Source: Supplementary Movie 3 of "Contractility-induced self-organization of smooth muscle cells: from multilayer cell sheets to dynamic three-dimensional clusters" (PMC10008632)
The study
The authors grow bovine aortic smooth muscle cells (passages 3-10) on flat surfaces, either fibronectin-coated glass or tissue culture plastic, film them for hours to days, and use image analysis and physical models to study how the cells organize over time.

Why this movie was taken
It is part of the basic description of untreated cultures. The authors label it 'Aggregate development'; they use 'aggregate' for a multilayer, hill-like mass of cells within the cell layer. It is a single panel of transmitted light (phase contrast look, 10X objective), with no fluorescent marker, so grey levels do not report any particular molecule. The printed clock runs from 00:00 to 24:00 h; 73 frames fit the stated interval of 20 min. Scale bar 100 µm. The seeding density and which of the two surfaces was used are not stated for this movie.

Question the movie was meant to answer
What happens over a day to the aggregate and to the cells around it, in shape, size, position and arrangement?

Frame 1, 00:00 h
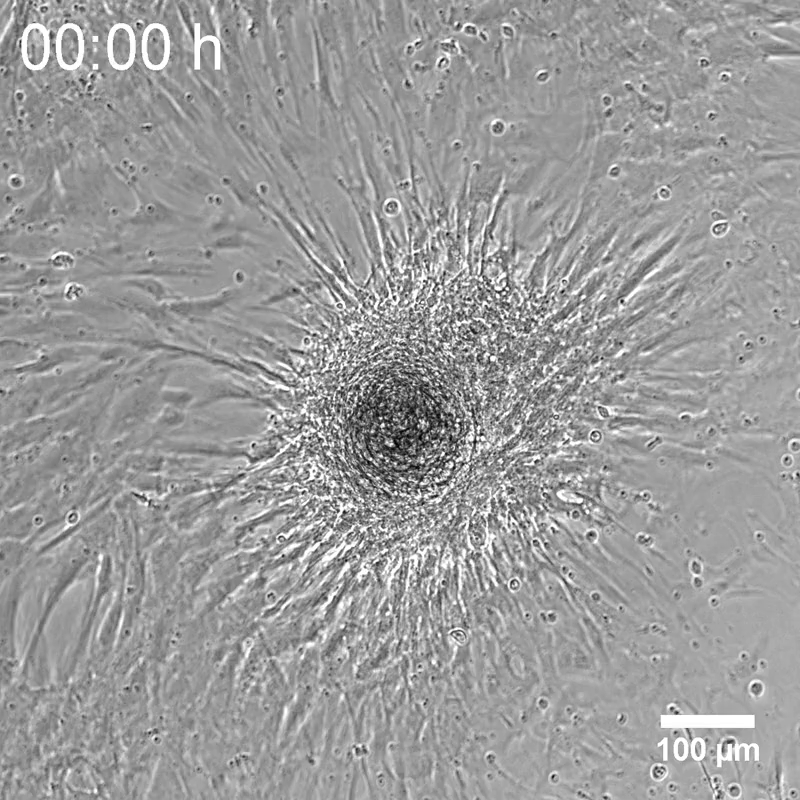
Vascular smooth muscle cells are spindle-shaped and contractile. They grip the substrate through integrin adhesions, pull on it and on each other with actomyosin, and secrete matrix. In culture they are known to align with their neighbours and pile into multilayered "hills and valleys", a balance of cell-cell and matrix cohesion, contraction and substrate adhesion. This untreated culture asks how one such hill and the cells around it change over a day.

The hill is already established at the start, so its initiation is not on record. Cells are stacked deepest in a compact core about 150 µm across, where the thick tissue darkens the transmitted light and single cells cannot be resolved. Around the core's edge the texture runs in concentric arcs, suggesting that cells there wrap circumferentially. A less dense, multilayered shoulder surrounds it, broader on one side, bringing the mass to roughly 300 µm. Beyond this, elongated cells point radially toward the mass and grade into a thin, flat sheet.

The radial cells may be under tension from a contracting core, may be crawling inward, or may be spreading outward; one frame cannot separate these. Small round bodies scattered over the sheet are probably loose or dying cells. Without markers, neither force nor contractile state can be read directly.

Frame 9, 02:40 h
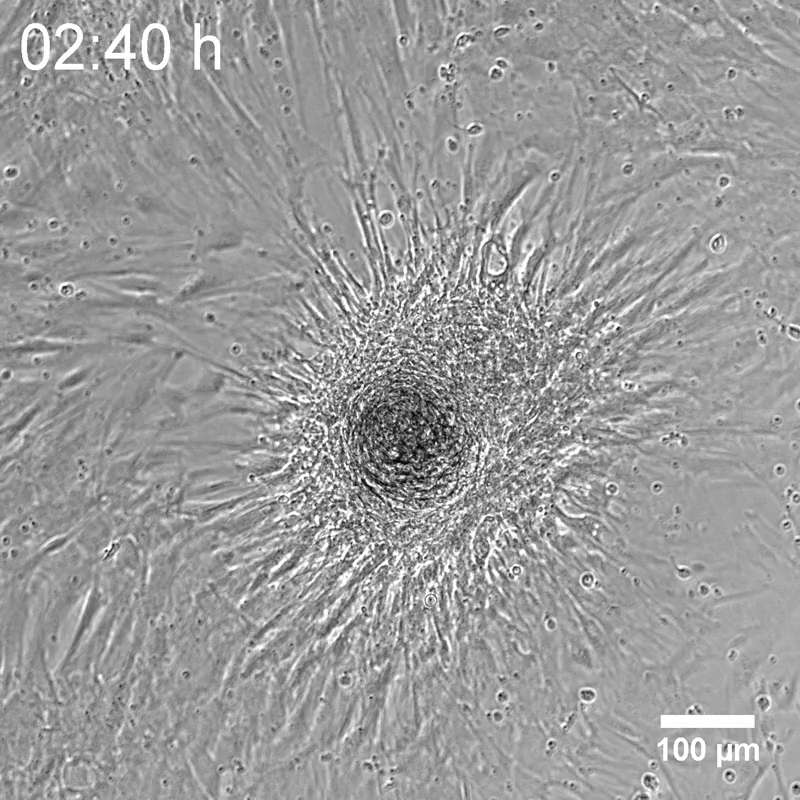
The hill is already travelling slowly as a unit while its border cells rearrange. The core moves about 12 µm away from the broad shoulder, at 4-5 µm per hour, keeping its diameter and circumferential arcs and turning by no more than a degree or two. Dense shoulder tissue moves about 10 µm the same way, so pulls around the hill are probably not quite balanced. Fast collapse or outward spreading of the whole mass over these hours is unlikely.

At the shoulder's outer edge, radial cells now stand out as separate, straight processes. A smooth rounded outline also becomes clear among them after about an hour and persists, with bright granules at its inner side; it could be a gap opening between the cells or a swollen, partly detached cell. Straightening of border cells would fit actomyosin contraction, though crawling remains possible.

In the surrounding sheet, elongated cells remodel independently: those bordering a lens-shaped opening come together, narrowing it. The layer is therefore motile, not fixed, around a persistent core.

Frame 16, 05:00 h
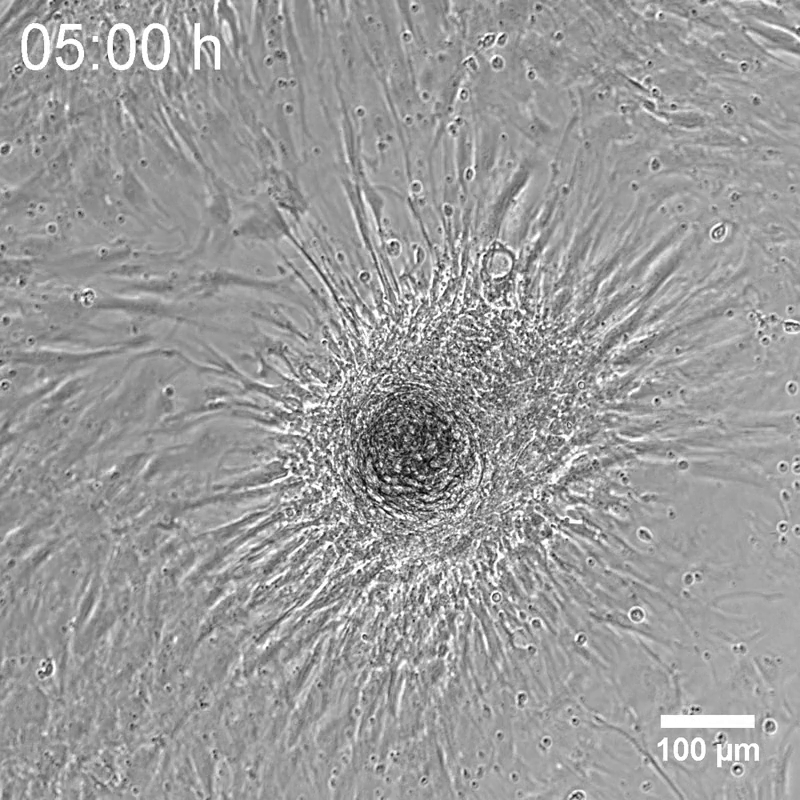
The hill keeps travelling as a unit, almost unchanged in size, while its border cells stretch further. The core moves about 14 µm further away from the broad shoulder, at roughly 6 µm per hour, keeping its diameter and showing no clear rotation. The dense shoulder moves about as far, and tissue on the leading side nearly as far, so the core is not sliding through the mass. The sheet on different sides drifts several micrometres in other directions, so this is not motion of the whole field. Unequal pull from cells around the hill could cause it, as could cells being added on one side.

Around the flank, radial cells become straighter and more separate. One spans from the hill to a broad, flattened cell region that appears in the sheet by about 04:40. Such straight spans suggest tension between hill and substrate, though cells crawling along one another could look similar.

The rounded structure barely shifts while the tissue behind it recedes. It changes from pear-shaped to nearly circular, and granular material lies against its inner side, which leans toward a swollen cell.

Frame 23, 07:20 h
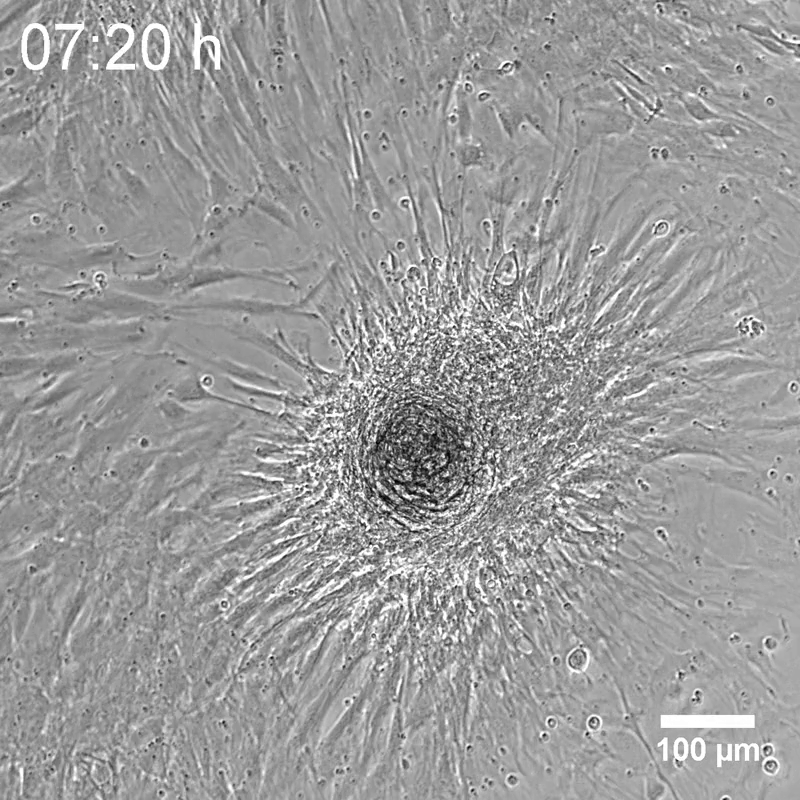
The hill loses some of its connections on one flank and keeps moving, now partly away from that side, as expected if its position depends on balanced pulls from surrounding cells. On the flank facing the flattened cell region, the straight span reaching that region is gone by about 06:00, and border cells now end as short, separate processes next to barer substrate. These cells probably detached and retracted, though crawling into the mass could look similar.

The core moves about 12-13 µm at nearly the same pace as before, with diameter and arcs kept, but its heading turns by roughly 30 degrees away from this flank. Tissue on the flank moves further than the core, about 20 µm, so it is drawn in. Release of tension could explain both, but the sequence does not prove cause.

Beside the core, shoulder texture becomes streaked along the core's edge, suggesting that cells there are aligning tangentially. The rounded outline changes from a circle to a teardrop pointing outward along its radial neighbours, with a granular body attached to its inner end. This favours a swollen or vacuolated cell being stretched over a gap between cells.

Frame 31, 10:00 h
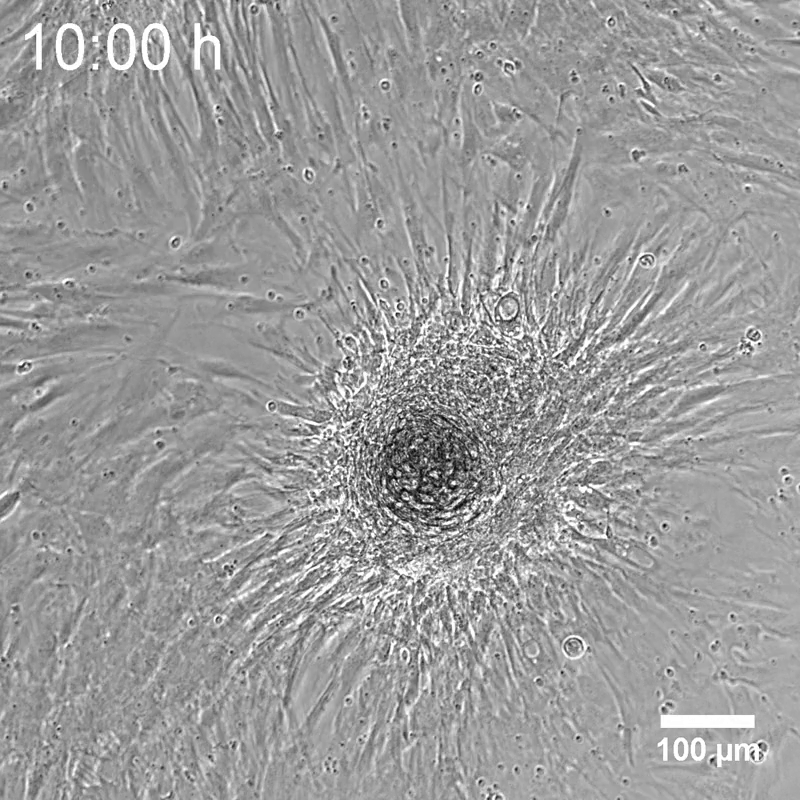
The hill contracts unequally as it travels. Its shoulder and the flank that lost connections earlier draw inward, while the opposite flank keeps its radial anchorage and moves only a few micrometres. On the retreating flank, long processes shorten gradually after 07:40, and a rounded cell or cell end at one tip comes roughly 60 µm closer to the core. The rounded outline moves about 35-40 µm inward, whereas the core shifts about 12 µm toward the still-anchored side. The sheet beyond the shoulder drifts outward by up to about 10 µm, so this is real tissue displacement. Actomyosin shortening after adhesions yield is the likeliest cause, although inward crawling would also bring cells closer.

Faint arcs now bend around the shoulder as well, suggesting that cells there are wrapping circumferentially. The core's diameter changes little.

Pulling is not uniform: beyond the shoulder, one long straight process stands out by about 09:00, still reaching into the sheet. The rounded outline relaxes from teardrop to oval and keeps its granular body, as a swollen cell would.

In the sheet a cell rounds up at 07:40 and has become two by 08:00, so the layer also gains cells by division.

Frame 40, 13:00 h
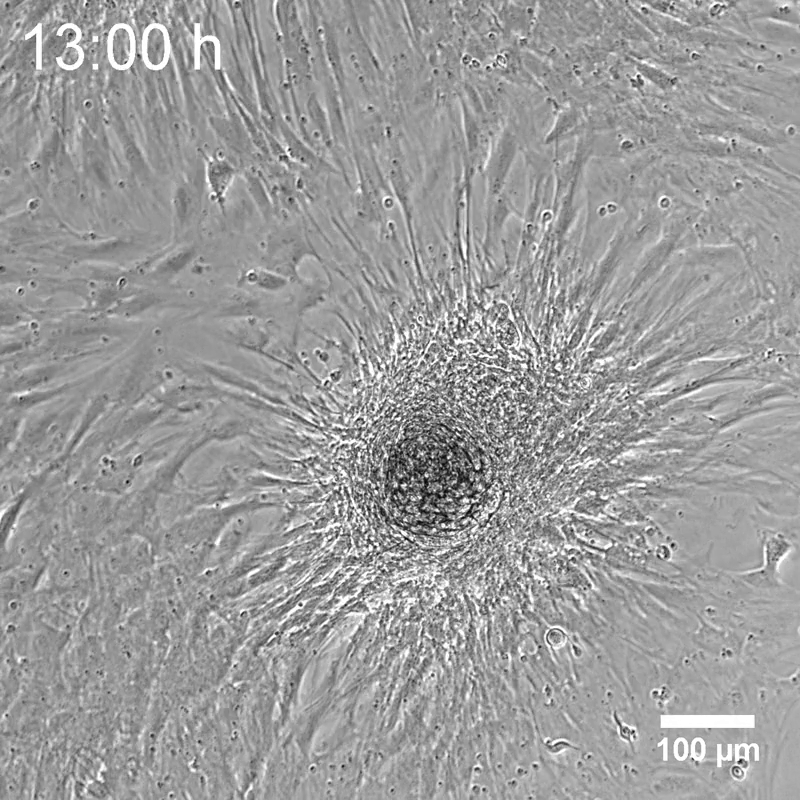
The hill regains long radial extensions on its formerly detached flank, so losing connections was reversible. Where border cells had ended as short, blunt processes, straight processes now reach outward, most clearly by about 12:00. They lead toward a region of the sheet where elongated cells fan from a common focus. Border cells have probably protruded and gripped the substrate again, or sheet cells have aligned and joined the mass. This makes a one-way contraction less likely than cycles of retraction and re-adhesion.

Renewed attachment does not stop the hill. The core moves about 13 µm at the same 4-5 µm per hour and in much the same direction, with shoulder and flank tissue moving along, and it keeps its diameter and arcs.

Beyond the shoulder, a long, straight process persists from about 10:40, suggesting maintained tension. The clear, rounded outline shrinks after about 12:00 over the granular body beneath it, so a swollen cell or bleb is probably collapsing.

In the sheet a cell rounds up at 12:20, is two daughters by 12:40 and respreads by 13:00, so division replenishes the layer.

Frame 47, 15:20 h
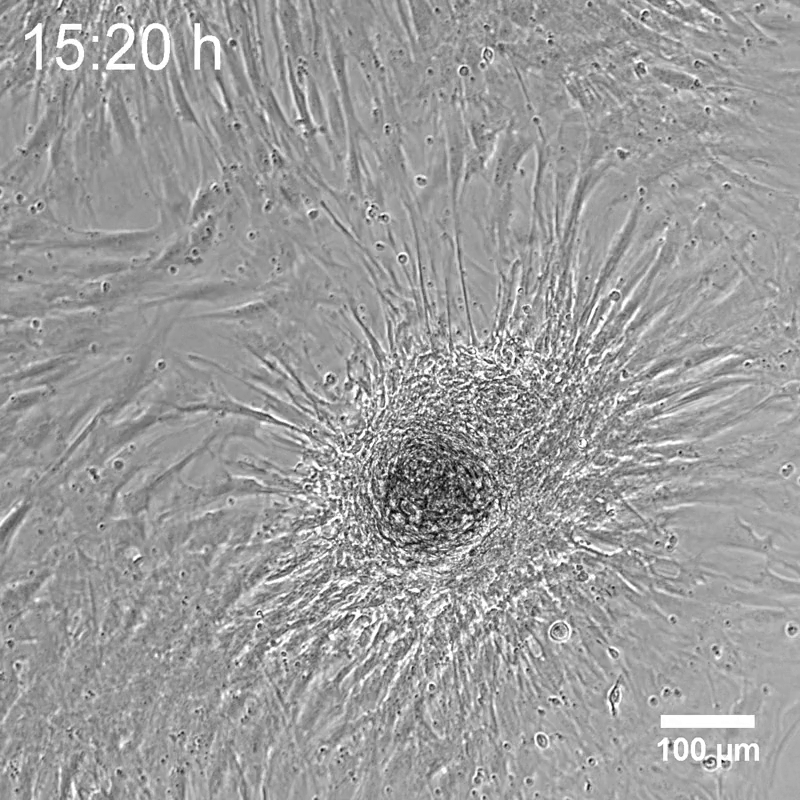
The hill speeds up and its border on the shoulder side gathers into a denser rim, while straight cells still tether it to the sheet. The core moves about 18 µm, nearly 8 µm per hour, away from the shoulder, and shoulder tissue moves about 20-23 µm. The fringe outside it retreats by roughly 40 µm, mostly around 14:00, when a patch of barer substrate opens. Long, thin processes now span that patch, as expected if cell bodies are pulled inward while their outer ends stay attached. Actomyosin contraction is the likeliest driver, though inward crawling could contribute.

The rounded outline is reduced to a small arc and is lost by about 15:00, but its granular body can be followed along the rim, so a collapsing, probably dying cell explains it better than a closing gap.

On the opposite flank, radial cells narrow a lens-shaped opening until it is hardly visible by about 15:00. Tissue there moves less than the core, so the hill also shortens ahead of it. The re-extended flank keeps its long processes. The core keeps its diameter and arcs, arguing for reshaping of the periphery rather than collapse of the centre.

A sheet cell divides at about 13:20.

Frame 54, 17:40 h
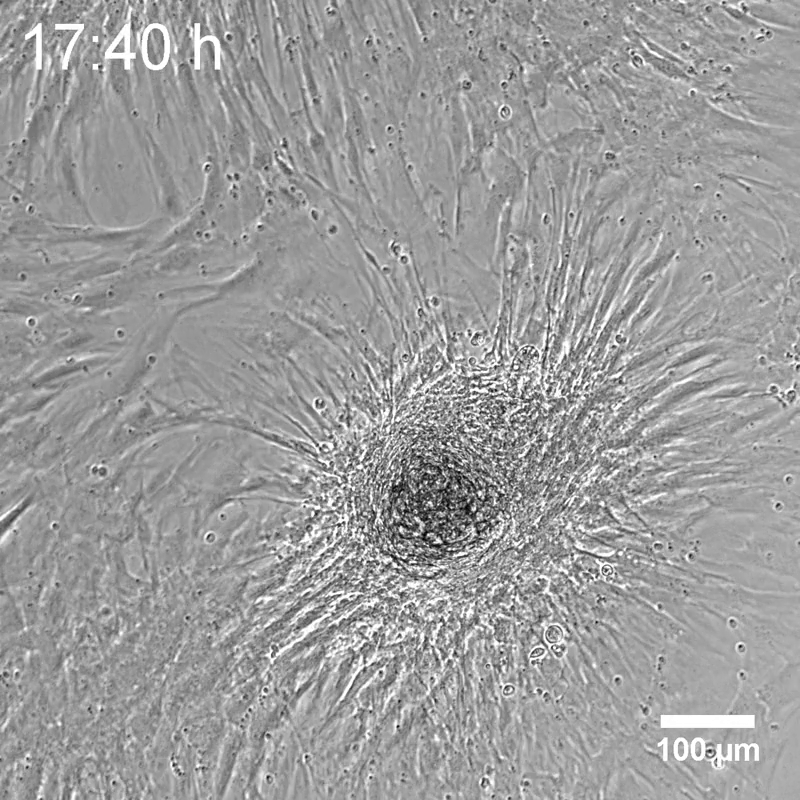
The hill is moving as a unit away from the shoulder side, while tethers there give way and others hold. The core shifts about 13 µm and shoulder tissue about 15-18 µm the same way, so the tissue between them shortens little. Several thin straight processes that crossed barer substrate from this rim are no longer recognizable; adhesions probably failed and the cells retracted. Remaining pull from the opposite skirt could then carry the mass, though order alone does not prove it.

Shoulder texture becomes more tangential and merges with the core's arcs, supporting circumferential wrapping. The granular body at the rim rounds up from about 15:40; it is probably the cell that carried the clear outline earlier, now swollen or dying.

On the skirt side, a compact spindle-shaped cell moves inward by roughly 90-100 µm, mostly after 16:00, and stops beside a rounded cell. Its fastest steps are near 100 µm per hour, well above the 25-30 µm per hour of crawling smooth muscle cells (PMC5088226), so it is probably loosely attached and is weak evidence for recruitment. The long process on the re-extended flank remains attached.

In the sheet a cell divides, with two rounded daughters at 16:20.

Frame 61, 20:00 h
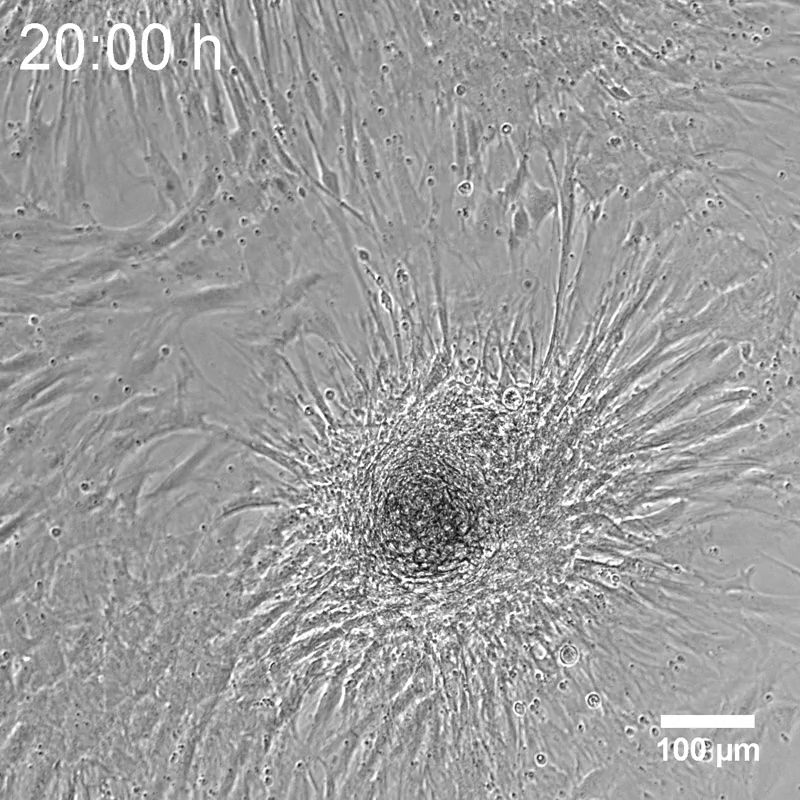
The hill keeps travelling away from its shoulder side and drags its rim along. Core and adjoining shoulder move together by about 20 µm, while the shoulder's outer flank moves nearer 28 µm and the granular body on the rim about 45 µm, so shortening is confined to the border. Tissue ahead of the core moves less than the core, so the leading side shortens too. The core keeps its arcs and roughly its diameter and turns by only 2-3 degrees.

Retreat leaves barer substrate behind the rim, where separate spindle-shaped cells lie stranded. A straight process about 200 µm or more long now spans this zone, clear by 19:20. It was probably stretched as its inner end followed the rim while its outer end held, although cells aligning end to end could look the same. Contraction that outpaces adhesion fits both outcomes.

By the skirt, the compact spindle cell moves rapidly outward again by 18:40 and is lost, so it did not join the hill. From 19:20 a bright, slender cell crosses the bare zone inward at over 100 µm per hour, too fast for ordinary crawling. In the outer skirt a cell rounds up at 19:00 and is two by 19:20, so cells are added close to the hill.

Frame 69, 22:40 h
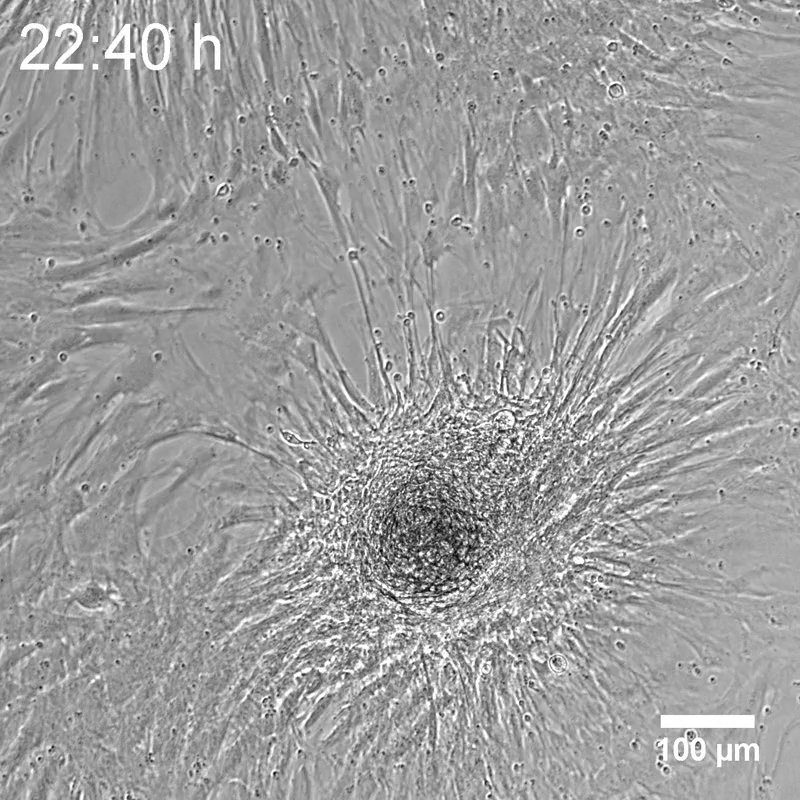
The hill keeps moving away from the shoulder side, mostly as a unit, while the cells tethering it there turn over. The core, the granular body in the shoulder and the rim all shift roughly 20-25 µm toward the skirt, whereas openings in the distant sheet stay put. The tissue between rim and core therefore shortens little this time.

The straight span stretched across the bare zone thins after about 21:20, can still be followed at 22:20, and is faint and interrupted by 22:40, consistent with its adhesion failing. Nearer the re-extended flank, another process carrying a rounded cell becomes clear by about 21:20 and joins rim to sheet over some 200 µm. Cells may have aligned end to end or been drawn taut by the retreating mass. Attachment is thus lost and regained in parallel.

The core's dark zone keeps its width and its arcs, so there is no sign of thickening at the centre. The bright, slender cell that was crossing the bare zone reaches the rim by about 21:40, travels along it and stays separate from the mass; it is probably weakly attached.

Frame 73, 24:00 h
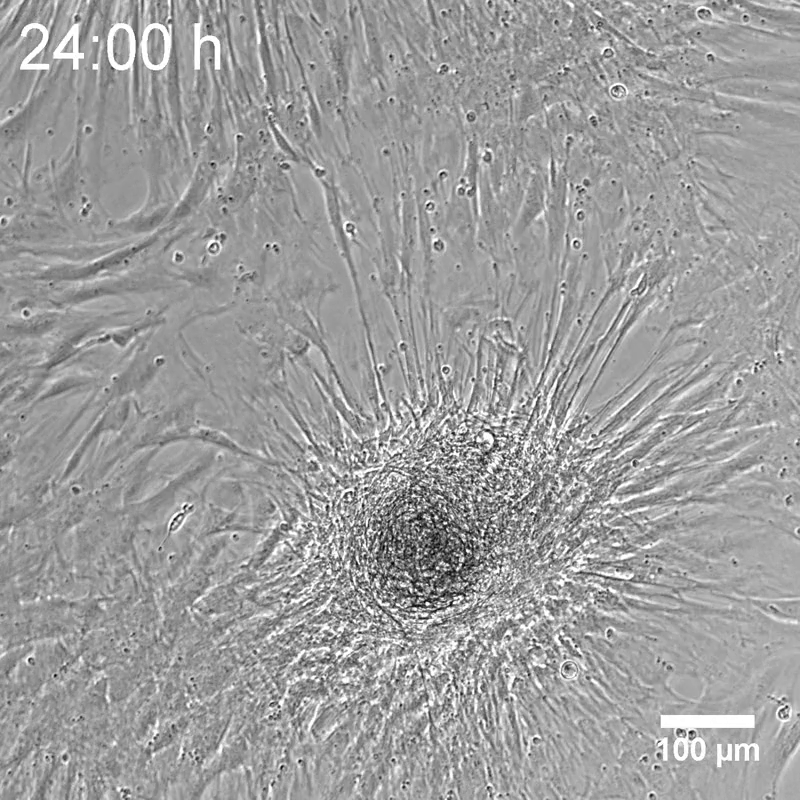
The hill moves faster than at any earlier time while the surrounding sheet adds cells by division. The core travels about 15 µm in 80 minutes, roughly 11 µm per hour, and keeps its arcs. Nearby shoulder tissue moves 15-20 µm with it, so most of the mass travels together; only the granular body on the rim moves further, about 28 µm. Straight processes still cross to the sheet, so contraction against remaining tethers fits, with inward crawling still possible.

Two flat sheet cells away from the hill round up by 23:00, appear as paired daughters by 23:20 and respread by 24:00. Proliferation can thus replenish the layer feeding the hill, though neither pair is seen joining it. The granular body has persisted for hours and is now smaller and brighter, favouring death.

The slender cell that had reached the rim moves about 160 µm outward after 23:00, several times faster than smooth muscle crawling in other cultures (25-30 µm per hour, PMC5088226). It is probably barely attached and was passing the hill rather than joining it.

Over the day, the core persisted and travelled while its border lost, regained and remodelled attachments.

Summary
Smooth muscle cells pile into a dense hill that spindle-shaped cells tether to the sheet. Its position probably reflects contraction balanced against those attachments, though no force was measured. The hill was already formed at 00:00 and travelled from the start, at about 4-6 µm per hour until 13:00, then mostly at 6-8, and about 11 after 22:40. Around 06:00 one flank lost long connections, and its border cells then retracted until 10:00. By 13:00 long processes reached out there again, so the loss was reversible, yet travel continued. From about 14:00 the fringe beyond the shoulder gave way to barer substrate crossed by tethers, some of which failed while others appeared. Over the day the core travelled roughly 140 µm toward the opposite skirt, and shoulder tissue slightly further, about 150-160 µm. The core kept its circumferential arcs and roughly its diameter, and turned by less than about 10 degrees. At least seven cells divided in the sheet and outer skirt, from 08:00 to the end.

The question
Partly answered. The hill persisted, travelled and became moderately more compact. Comparing 00:00 with 24:00, the dense mass shortened along its direction of travel from roughly 300 to 240 µm, with uncertain borders. Tissue ahead of the core shortened most, by about a quarter, and the shoulder by about an eighth, while the core itself was hardly strained. Surrounding cells stayed mainly radial, but those behind the retreating shoulder changed from a packed fringe into separate, straight tethers across barer substrate (20:00, 24:00). The frames at 07:20 and 13:00 show one flank losing and regaining long extensions. The hill stayed joined to the sheet, unlike the aggregate in the authors' Movie 4, which tears away and rounds into an opaque cluster. The movie does not show how the hill started, its height, its cell number or the forces. Contraction, crawling and cell addition therefore remain unseparated.

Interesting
1. The hill travels while its core stays intact. A contracting skirt ahead, with shoulder tethers failing behind, could move it; the shortening ahead fits, but the core could also be riding over skirt cells. For a later, rounded cluster the authors say anchoring cells detach when contraction exceeds adhesion. The displacement is clear; the cause is moderately likely. Traction force microscopy, cutting tethers on one side, or myosin inhibition could test this.

2. Circumferential texture in the core meets radial cells outside, and arcs later extend into the shoulder. Cells may wrap around the hill like a contractile belt or simply follow its curvature. I am fairly sure of the texture, less of cell orientation, because single cells are unresolved. Confocal imaging of actin and nuclei, with sparse labelling to follow cells, would show orientation and any movement hidden in depth.

3. Cells around the hill divide throughout the day, once in the outer skirt, while a swollen cell at the shoulder's rim loses its clear bleb and persists as a granular, probably dying body. Cell turnover could change the hill's size independently of contraction. The divisions are convincing; death is tentative, and no daughter was seen joining the hill. Nuclear tracking with a caspase reporter, and blocking proliferation, could measure gain and loss.

